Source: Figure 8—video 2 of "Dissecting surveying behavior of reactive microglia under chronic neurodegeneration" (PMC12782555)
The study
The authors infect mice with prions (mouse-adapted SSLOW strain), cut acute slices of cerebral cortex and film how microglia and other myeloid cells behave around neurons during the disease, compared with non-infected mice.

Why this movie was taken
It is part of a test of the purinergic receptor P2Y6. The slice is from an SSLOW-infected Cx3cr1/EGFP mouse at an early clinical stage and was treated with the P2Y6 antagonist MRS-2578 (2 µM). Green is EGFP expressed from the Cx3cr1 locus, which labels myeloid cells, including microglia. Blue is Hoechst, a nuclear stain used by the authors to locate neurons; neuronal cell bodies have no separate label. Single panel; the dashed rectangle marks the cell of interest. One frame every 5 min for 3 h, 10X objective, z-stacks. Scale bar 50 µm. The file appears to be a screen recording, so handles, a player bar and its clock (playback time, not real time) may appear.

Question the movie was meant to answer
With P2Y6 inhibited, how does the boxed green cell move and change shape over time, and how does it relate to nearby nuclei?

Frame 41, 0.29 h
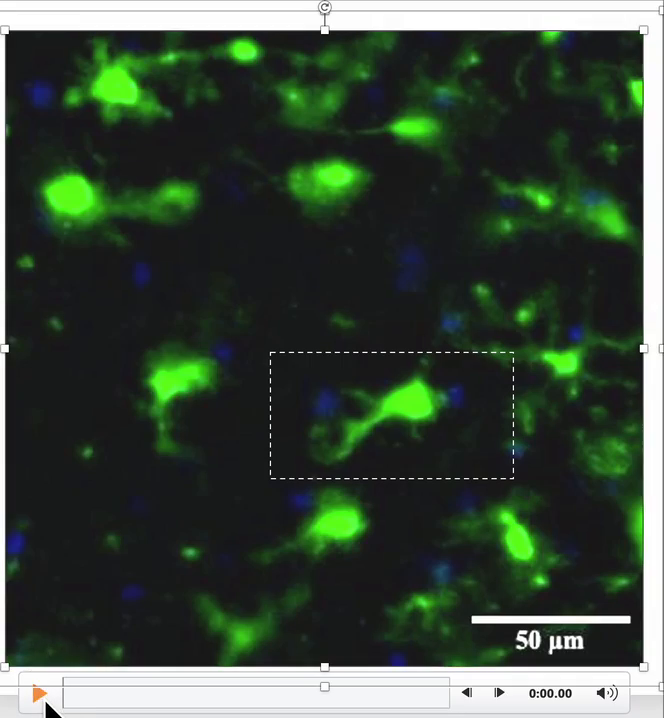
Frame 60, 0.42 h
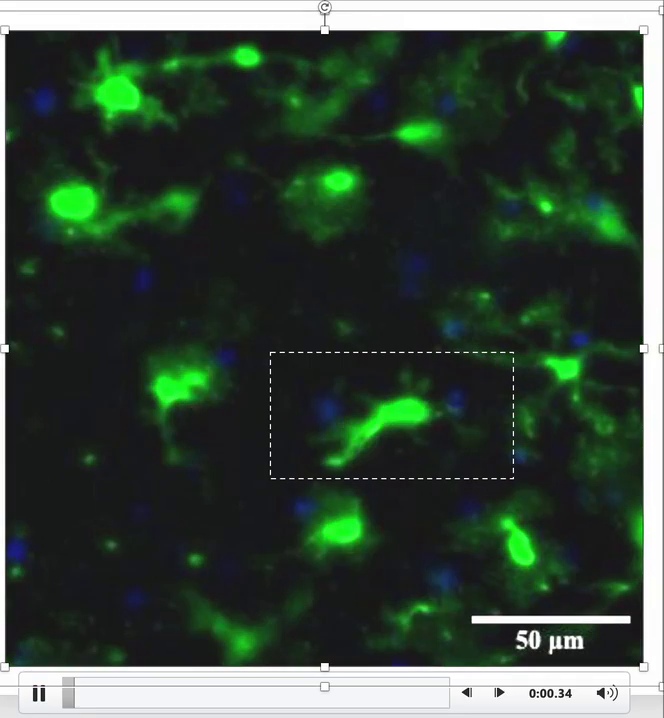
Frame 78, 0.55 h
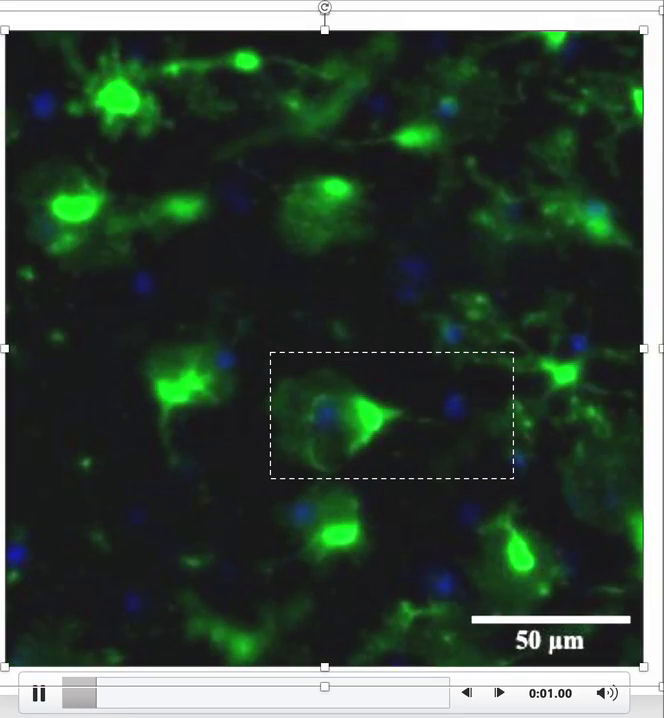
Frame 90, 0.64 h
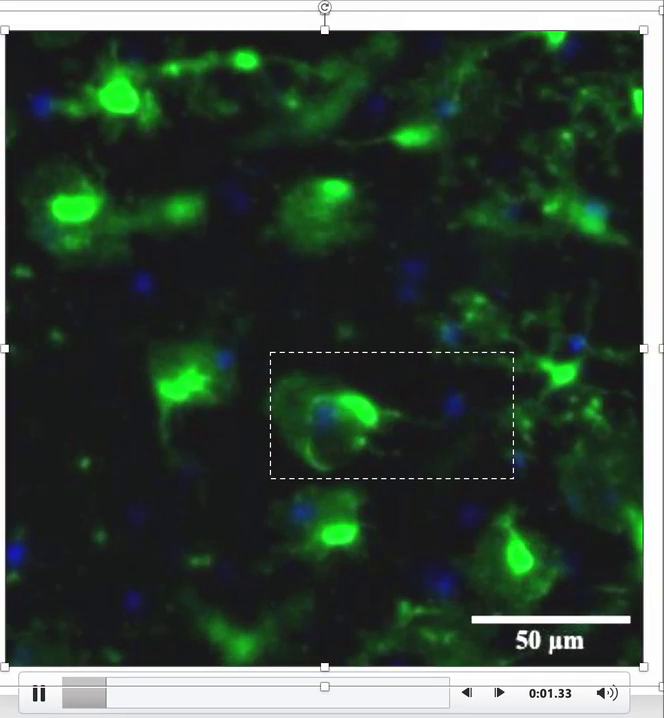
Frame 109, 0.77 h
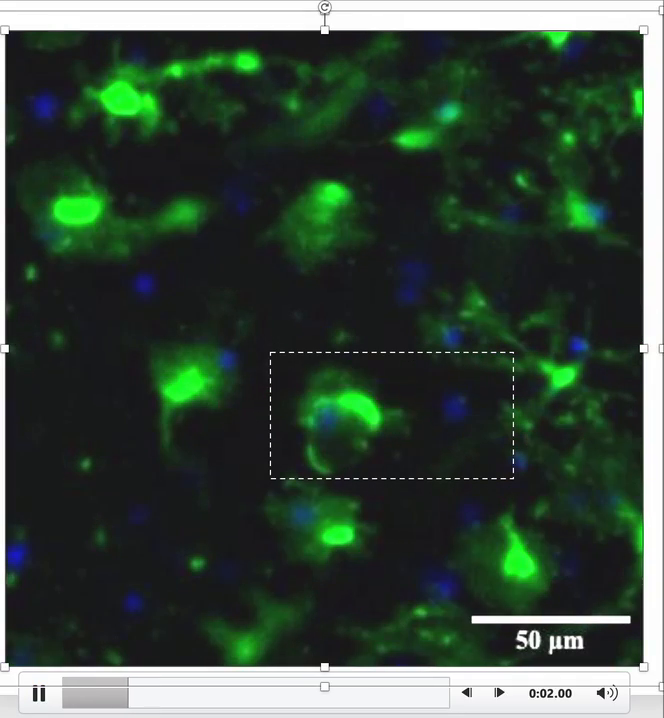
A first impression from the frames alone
Many myeloid cells spread rounded veils almost together in the first few imaging steps. Frames: when playback starts, most of these cells have bulky somata and little or only fuzzy veil. Within about two to four 5-min steps the boxed cell, the central neighbour, the upper-left cell, the neighbour below and the drop-shaped cell all have compact or crescent somata beside broad, dim, rounded sheets. The notes describe these veils cell by cell but not their shared onset. Inference: one tissue-wide event such as slice transfer, warming, illumination, drug arrival or an ATP/UDP release wave may have triggered a common switch from bulky soma to crescent plus lamella. P2Y12 or another receptor could carry such a signal while P2Y6 is blocked. A focus change after the first stack could also reveal veils in all cells at once.

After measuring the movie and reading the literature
A few microglia flatten as filming begins
In the first 15 minutes of filming, 4 of 12 immune cells in one diseased mouse brain slice shrank their bright body and spread a thin sheet while the tissue was still sliding into place, but neither a shared trigger nor a link to the drug could be established.

What could not be tested comes first: the movie has no raw planes, no mock-treated partner and no nucleotide sensor, so every cause below is inference.

What is seen is narrower than the first reader's claim. After discarding the poster image and correcting for drift, 4 of 12 cells flattened within 15 minutes: the upper-left, central, boxed and lower cells gained 42-66% dim sheet and lost 20-42% bright soma. The fifth named cell, the drop-shaped one, did so only later. Eight of twelve did not make the combined change. Automatic territories found only 2-3 of 11-12, partly because they miss the boxed cell's sheet. Clustering at the start is significant in most versions (p 0.002-0.08) but not in all, and is weak (0.05-0.26) if any start time is allowed. Sheets were lost later at different times.

The tissue was sliding: half of the whole drift fell in the first three steps. A focus contribution is not excluded. Nuclear brightness rose smoothly and a stellate cell kept its edges, but nuclear size dipped at first, one focus test failed, and defocus would also conserve total green.

Other movies limit the explanation. The second P2Y6-inhibited movie showed field-wide soma loss (x0.86) with little drift, but only 3 of 16 cells by one test (p 0.02) and 2 of 11 by another (p 0.10). Four untreated movies gave 2 of 26 cells against 4 of 22 in treated ones, which is no difference (p 0.39). Two untreated movies also gained sheet early, and one of them drifted while its soma area rose. So drift is neither necessary nor sufficient, and a drug link is not shown.

I still rank a response to transfer and warming first (about 35%), ahead of coincident surveying cycles (25%) and focus (20%). A drug or solvent effect remains possible; drug arrival is unlikely as a trigger, because slices were incubated for 30 minutes beforehand. A wave through P2Y12 is untested.

The source paper shows the boxed cell before and after in Figure 8b but reads it as shuttling, and its hour-long or three-hour averages would hide a shared onset. The nearest known work already reports rapid slice-induced microglial change within 20 minutes, in ramified cells losing processes. What is left as new is small: transient flattening in a minority of cells in one movie. The useful point is a caution about the first minutes of such recordings; mock slices, raw stacks and a longer rest would settle it.

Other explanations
1) Coincidence of ordinary surveying/envelopment cycles, about 0.25. For: only 4/12 cells; any-start p 0.05-0.26; the boxed cell spreads again near s15 (569 um2) and the drop cell is late; automatic counts are smaller. Against: start-specific p mostly 0.002-0.08, and a weak repeat in Fig 8 v1.
2) Focus or axial shift after the first stack, about 0.2 alone or as a contributor. For: slide at the same step, 10X optics, integrated green conserved (defocus would do the same), and nuclear half-max area dips at first (151, 125, 125, 141, 163 px), which could be slight refocusing. Against: nuclear brightness rises smoothly (1.00, 1.08, 1.19, 1.32, 1.38, 1.45), right stellate cell edges stay flat (45, 47, 47, 45), only some cells change, ten-plane stacks through 20 um. The static-puncta focus test failed. Not excluded.
3) MRS-2578 or DMSO effect, about 0.12. Field soma loss at the start is seen in 2/2 treated and 0/4 untreated movies, but cell counts do not differ (4/22 v 2/26, p 0.39) and there is no mock movie. Drug arrival as trigger is unlikely: 30 min incubation before filming.
4) ATP/UDP wave through P2Y12, about 0.04: not tested.
5) Poster or compression artefact: excluded from frame 46 on. Illumination: not testable.

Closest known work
Nearest opened: PMC11208608 (passages). Microglia in acute slices change rapidly, with process endings down ~50% by 20 min and sphericity peaking at 1-2 h, dependent on P2Y12 and CX3CR1, with focal ATP events. Same: fast change after slicing. Differs: ramified cells rounding up in 300 um slices; here amoeboid cells of a prion-infected slice flatten for a time, in mice the source says lack functional Cx3cr1. Left as new: only a transient sheet-like flattening in 4 of 12 cells in one movie.
PMC11604457 (passages): resting time alters microglial shape and process speed over 4-8 h; no early sheets in the passages read.
PMC13365027 (passages): aged-mouse slice filming; no shared onset or sheets found.
PMC10929239, PMC7982483: seen in search only.

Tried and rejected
Phase correlation gave false zero drift by locking onto the fixed box and scale bar; nucleus tracking replaced it. Fixed windows and a badly drawn box territory were replaced. Static-puncta focus test uninformative. Fig 5 v2 drift hit the search limit, so is unreliable. My first version said the change was absent from untreated movies and favoured settling at 0.5; the per-cell test on all movies and the drift comparison did not support this, so both were cut back. Limits of a check: no drift correction, 3-13 cells per movie, approximate pixel scales, fixed territories.

